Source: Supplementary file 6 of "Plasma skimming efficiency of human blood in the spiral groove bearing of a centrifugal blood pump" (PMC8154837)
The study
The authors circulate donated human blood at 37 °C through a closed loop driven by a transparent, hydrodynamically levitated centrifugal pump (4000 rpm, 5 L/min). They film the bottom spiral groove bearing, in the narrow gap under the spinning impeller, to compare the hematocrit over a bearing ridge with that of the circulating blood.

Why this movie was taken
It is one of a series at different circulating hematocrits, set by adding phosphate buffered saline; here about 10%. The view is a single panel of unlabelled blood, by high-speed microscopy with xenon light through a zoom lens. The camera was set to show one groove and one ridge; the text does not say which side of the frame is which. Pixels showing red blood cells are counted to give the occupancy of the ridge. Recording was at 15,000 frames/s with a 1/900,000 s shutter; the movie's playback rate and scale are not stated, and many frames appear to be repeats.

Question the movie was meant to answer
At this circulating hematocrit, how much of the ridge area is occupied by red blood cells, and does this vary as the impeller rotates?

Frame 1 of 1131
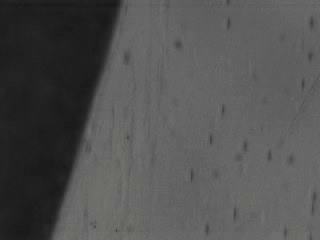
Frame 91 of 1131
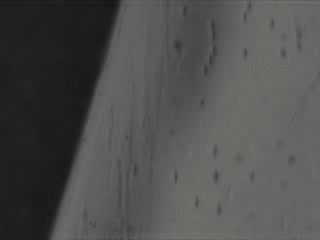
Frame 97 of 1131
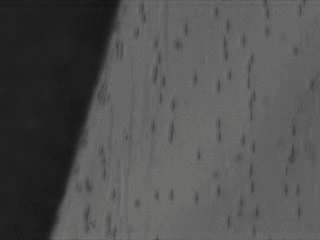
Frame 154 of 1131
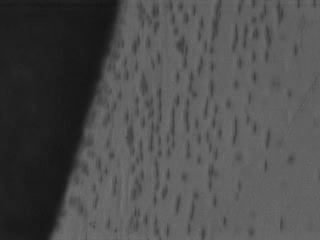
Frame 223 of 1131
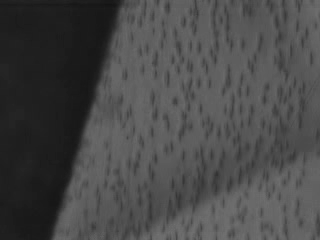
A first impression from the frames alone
Red cells enter the ridge gap in six unequal pulses per impeller turn, and the same sequence repeats each turn. Seen: the ridge alternates between near-empty (129, 323, 710) and packed (232, 607) in a fixed order. The notes count six main intakes about 63 movie frames apart, repeating every 376 frames, with the same pulse always weakest and the same one always fullest. Impeller marks return with the same period. Established: hydrodynamic bearings can tilt or whirl, and vanes pass a fixed point once per turn. Inference: a regular six-per-turn drive, with its size graded by tilt or uneven impeller geometry, acts on either the gap or the groove supply. If so, plasma skimming here is a rhythmic process, and its mean hides the mechanism. The cause and the vane number are not visible.

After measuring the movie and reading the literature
Red cell bursts repeat every impeller turn
In one film of dilute blood in a transparent pump, red cells crossed a thin bearing gap in the same uneven sequence on all three filmed turns of the impeller, with about six bursts per turn, and five films of denser blood darkened at nearly the same impeller positions; why is untested.

The tests that would decide the cause (another vane number, another speed, gap recorded with impeller angle) cannot be run on these files. What follows is a confirmed rhythm with an untested cause.

Blood pumps whose impeller floats on a thin film rely partly on plasma skimming: red cells stay in the bearing grooves and mostly avoid the high-shear ridges. The paper reports skimming as a mean. The first reader saw cells arrive in six unequal pulses per turn.

In the 10% movie I detected 1 to 367 cells per frame, and 3 of 3 turns repeat the same sequence at r above 0.98. The film is not looped: different cells appear each turn. Pulse 4 is fullest and pulse 2 weakest in 3 of 3 turns. Six peaks appear in every turn at two smoothing settings, but four or five at stricter ones. The sixth harmonic is the largest in the cell count (43%, p about 0.005), yet not significant in plain brightness (p 0.31). Dust contrast and edge sharpness barely change, so the empty intervals truly lack cells.

In 5 of 5 other movies the brightness cycle repeats each turn and, when aligned only on moving impeller shadows, matches the main movie at r 0.91 to 0.94. It follows the 10% cell count even after the background cycle is removed (r 0.80 to 0.86). The fullest pulse is the same in 15 of 15 turns; the weakest is the same by peak but not by mean. The six-fold component passes p 0.05 in 4 of 5, and these share one impeller, so they are not independent. Cells were seen thinning at 15%; at 20% and above the evidence is brightness only.

The rhythm is therefore fixed to that impeller. Its six vanes are the simplest six-fold source, but magnets, or an irregular impeller without a true six-fold drive, remain open. A more than twenty-fold change in cells is hard to obtain from gap height alone, so concentration probably varies. Fronts reach the groove edge first, but impeller marks sweep the same way.

Novelty is small. Fig. 3 already plots occupancy over three turns, and the text notes the variation; Figs 2, 4 and 5 add no phase information. The published 10% and 15% curves, hand-read, carry little sixth harmonic, and the 10% curve does not match this movie, so plots and films may be different runs. What remains new is the pulse number at 10%, its match to six vanes, and the conserved phase to impeller marks in six of six movies.

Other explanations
1. Impeller reflectance or focus. For: brightness is locked to marks; background correlates with darkness at 0.72 in the 10% movie; at 20-35% cells cannot be counted independently. Against: cell counts, dust contrast, edge sharpness; correlation survives removal of the background cycle. 0.03 as whole cause at 10%; 0.15 as a large part of the brightness rhythm at 20-35%.

2. Looped movie. Against: different cells each turn. Below 0.01.

3. Another six-fold impeller part, such as magnets or pockets. For: the impeller is not seen in detail and no magnet layout is given in the text read. Against: none is described, whereas six vanes are. 0.25.

4. No true six-fold drive, only an irregular impeller fingerprint with about six lumps. For: peak number falls to four under stricter settings, spacing is uneven, first and second harmonics are strong, and Fig. 3's curves have little sixth harmonic. Against: cell-count p 0.005; p below 0.05 in 4 of 5 other movies, though these share one impeller and are not independent. 0.25.

5. Whirl not locked to rotation. Against: conserved phase to marks in 6 of 6 movies. 0.02.

6. Gap height alone (about how, not which part). For: tilt changes the gap once per turn; Fig. 2 shows the mean gap varies with viscosity, with wide error bars. Against: more than twenty-fold change in cell number. 0.2.

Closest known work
Nearest: PMC8154837 (the source, opened). Same pump and movies; already plots the repeat each turn. Left as new: about six pulses in the 10% cell count, their match in number to six vanes, and the fixed phase to impeller marks in six of six movies.

PMC11345322 (opened in part, text only, figures not seen): later spiral-groove study with porcine blood; plots ridge occupancy over 100 ms and explains cell entry by Couette mixing from groove to ridge. No rotational-phase or vane analysis in the parts read.

PMC12960318 (opened, passages): tilt and precession of a magnetically levitated rotor and blade-passage peaks in pressure; no cells or bearing film.

PMC6589295 (not opened, search abstract only): pulsatile flow and spiral-groove suspension force.

The source's 2016 bovine study (its reference 17) and Leslie 2013 on cell exclusion in Couette flow were not read, and could contain phase data.

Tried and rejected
Loop test (rejected). Contrast loss, focus and reflectance (rejected as main cause at 10%, not fully excluded as a contributor at 20-35%). Random lumpiness by block shuffle: cell count p 0.005-0.006; brightness p 0.31 at 10%, 0.075 at 15%, 0.016-0.036 in the four denser movies. Peak number under four settings: six at two, four to five at one, four at one for cell count. Weakest pulse by window mean: pulse 2 at 10% but pulse 6 in the five others. Local-contrast counting in movies at 20% and above: saturates or inverts, not used. Groove-first lag as proof of groove supply: ambiguous. Match to Fig. 3 in both directions and eleven thresholds: no match. Groove brightness: only a very small sixth-harmonic signal, not interpreted. One script returned no output and was rerun.

